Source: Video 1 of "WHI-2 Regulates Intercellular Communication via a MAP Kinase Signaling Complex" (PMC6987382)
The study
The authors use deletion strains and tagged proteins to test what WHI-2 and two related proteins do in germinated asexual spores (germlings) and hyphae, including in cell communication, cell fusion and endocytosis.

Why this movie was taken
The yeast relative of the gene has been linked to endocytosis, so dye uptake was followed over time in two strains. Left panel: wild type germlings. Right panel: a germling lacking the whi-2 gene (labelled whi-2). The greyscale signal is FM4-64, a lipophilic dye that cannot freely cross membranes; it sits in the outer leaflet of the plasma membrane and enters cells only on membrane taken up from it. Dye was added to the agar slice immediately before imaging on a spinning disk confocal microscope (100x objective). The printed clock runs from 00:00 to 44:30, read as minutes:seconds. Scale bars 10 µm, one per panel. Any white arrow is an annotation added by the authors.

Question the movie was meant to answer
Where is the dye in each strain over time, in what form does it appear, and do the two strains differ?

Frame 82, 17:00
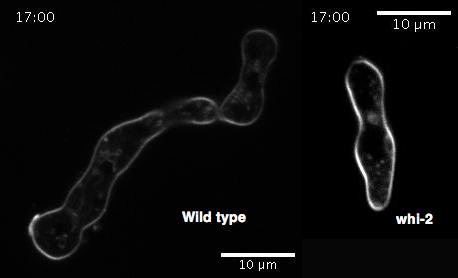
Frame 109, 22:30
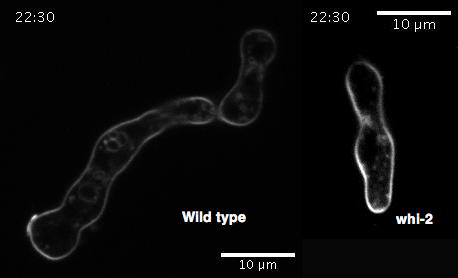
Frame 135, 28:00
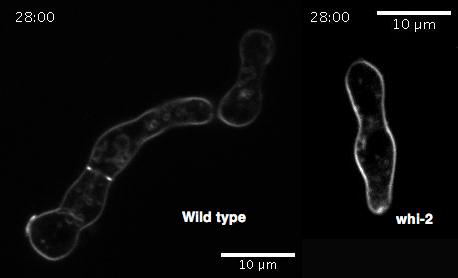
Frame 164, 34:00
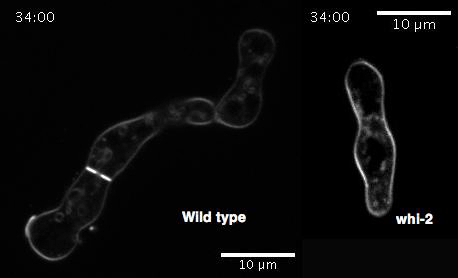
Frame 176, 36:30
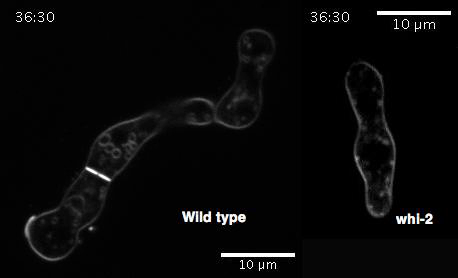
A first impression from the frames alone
Endocytosed dye outlines many lasting ring-shaped organelles in wild type, but stays mainly in puncta and patches in the whi-2 cell. Seen: from about 14:00 the larger wild type germling repeatedly shows dye-rimmed rings with dark centres, up to about 3 µm. The whi-2 cell takes dye into puncta early (02:30) but shows no comparable large rings by 44:30. Established: FM4-64 enters on endocytosed membrane and can reach late endosomes and vacuole membranes. Inference: loss of WHI-2 may leave uptake intact but alter a later step, such as endosome maturation, endosome-vacuole fusion or vacuole shape. The compact smaller wild type germling also shows mainly puncta and small ring-like spots, so cell type or age could contribute.

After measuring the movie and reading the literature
Dye rings form in wild type, not whi-2
In one larger normal fungal germling, a membrane dye taken up from the surface comes to outline many round organelles, while in the one germling lacking whi-2 it stays in dots and smears, a contrast the authors themselves report.

Fungal germlings take up surface membrane and send it through endosomes to vacuoles. FM4-64 follows that route, so its form inside the cell hints at how far the membrane has gone.

The counter-evidence comes first. The movie holds one mutant cell and two wild type germlings, and rings are frequent in only one of the two. The small wild type germling has a ring density as low as the mutant's (0.62 against 0.54 per 100 µm²), so the movie alone cannot separate genotype from size or age. It has no compartment marker and no measure of entry rate, and the other movie lacks FM4-64.

Within those limits the first reader's contrast is real. In the larger wild type germling, dye-rimmed rings of about 1.1 to 2.7 µm are rare before 9.5 minutes. After 14 minutes they appear in 61 of 61 distinct images, 292 detections in all, against 29 in the whi-2 cell. Wild type rings recur near the same place in the next image more often than chance (54 of 286 within 0.5 µm, against 9 of 244 ten images apart). The whi-2 hits do not (0 of 29), which suggests gaps between dots. Rings pasted into whi-2 frames were recovered in 22 of 32 trials, and in 30 of 32 when brightened, so missed detection does not explain the gap. 'Lasting' holds for the population; single rings move and were not followed. Rings also begin before the reader's 14:00.

The paper already reports this. Its text describes round structures in wild type from about 9.5 minutes and delayed accumulation as small elements in the mutant. Figure 3A and B show it in other cells, including compact wild type germlings, which weakens the size explanation. The supplement's legend points to the vesicles. Figure 5 adds a flow cytometry shift that whi-2-gfp partly moves back, so a form of the proposed complementation test exists. Figures 2 and 4 use the dye only to tell strains apart.

The rest is inference. The rings match Neurospora RAB-7 prevacuolar compartments in size and shape, but could be vacuoles. Normal entry with a later fault fits the early dots in the mutant and my reading of Figure 5. Against it, the authors describe delay, and the mutant's internal signal stays low relative to its membrane, although the panels are not scaled alike. A dark, unrimmed region in the mutant is unidentified. I judge the observation confirmed, the late-step reading untested, and the finding already in the source paper.

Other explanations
1. Slowed endocytosis from the first step (authors' reading), about 25%. For: 'delayed' in the text; the AMPH-1 link; low late interior ratio. Against: puncta within 2.5 min. Not excluded, as puncta do not measure entry rate. 
2. Cell size, age or growth state rather than genotype, about 15% as sole cause in this movie. For: small wild type germling has a ring density like whi-2, and its hits do not recur either. Against: compact wild type germlings in Figure 3A,B show round structures; Figure 5 is a population assay that whi-2-gfp partly moves back. 
3. Display, focus or saturation artefact, under 5%. For: different scaling, whi-2 background clipped to 0, focus jumps near 4-12 min. Against: implanted rings are recovered in whi-2 frames; wild type rings recur above chance. 
4. Vacuoles exist in whi-2 but their membrane is unlabelled (dark mid-cell region): cannot tell. For: the region is present in most sampled images. Against: no brightfield or lumen marker; could be nuclei or another excluded organelle.

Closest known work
Nearest: PMC6987382 (source, opened): same observation and strain contrast, read as an endocytosis defect. What is left as new is only the counts, and an untested late-step reading. 
PMC10124863 (opened, passages): Neurospora RAB-7 prevacuolar compartments are rings or horseshoes 1-3 µm wide that change shape fast; matches the wild type rings in size and form, but in hyphal tips and with no whi-2 mutant. 
PMC3025985 (opened, passages): Magnaporthe ΔMovam7 has small fragmented vacuoles and an FM4-64 endocytosis defect; same kind of phenotype, different gene. 
PMC9501185 (opened, passages): Rvs167 (amphiphysin-type) deletion in Arthrobotrys delays FM4-64 uptake with fewer puncta; entry-type defect, related to AMPH-1. 
PMC9141721 (opened, passages): Magnaporthe Whi2 needed for mitophagy but not for general autophagy or the cytoplasm-to-vacuole pathway, which gives no support to a broad vacuole defect there; no FM4-64 passage returned. 
PMC3365027 (opened, passages): Neurospora coronin mutant has partly disrupted FM4-64 uptake; different gene. 
PMC6126876 (opened, passages): Whi2 as a TORC1 regulator; no trafficking result in the passages. 
PMC4674805 (search abstract only): Mon1/Rab7 in Fusarium vacuole fusion.

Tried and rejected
Two early ring detectors scored the tube outline itself as rings in both strains; their ring counts are not used. A third gave no output. A fourth cut off part of the whi-2 cell and was rerun on the full cell; one sampled mask there still lost the tip when it was out of focus. Comparing total dye uptake between strains was dropped because of different scaling, clipping and focus jumps. Wild type interior ratios before 12 min are not trusted (defocused mask). Frame-to-frame linking gave recurrence above chance but no lifetimes. Seven literature searches returned no other paper with this whi-2 phenotype.

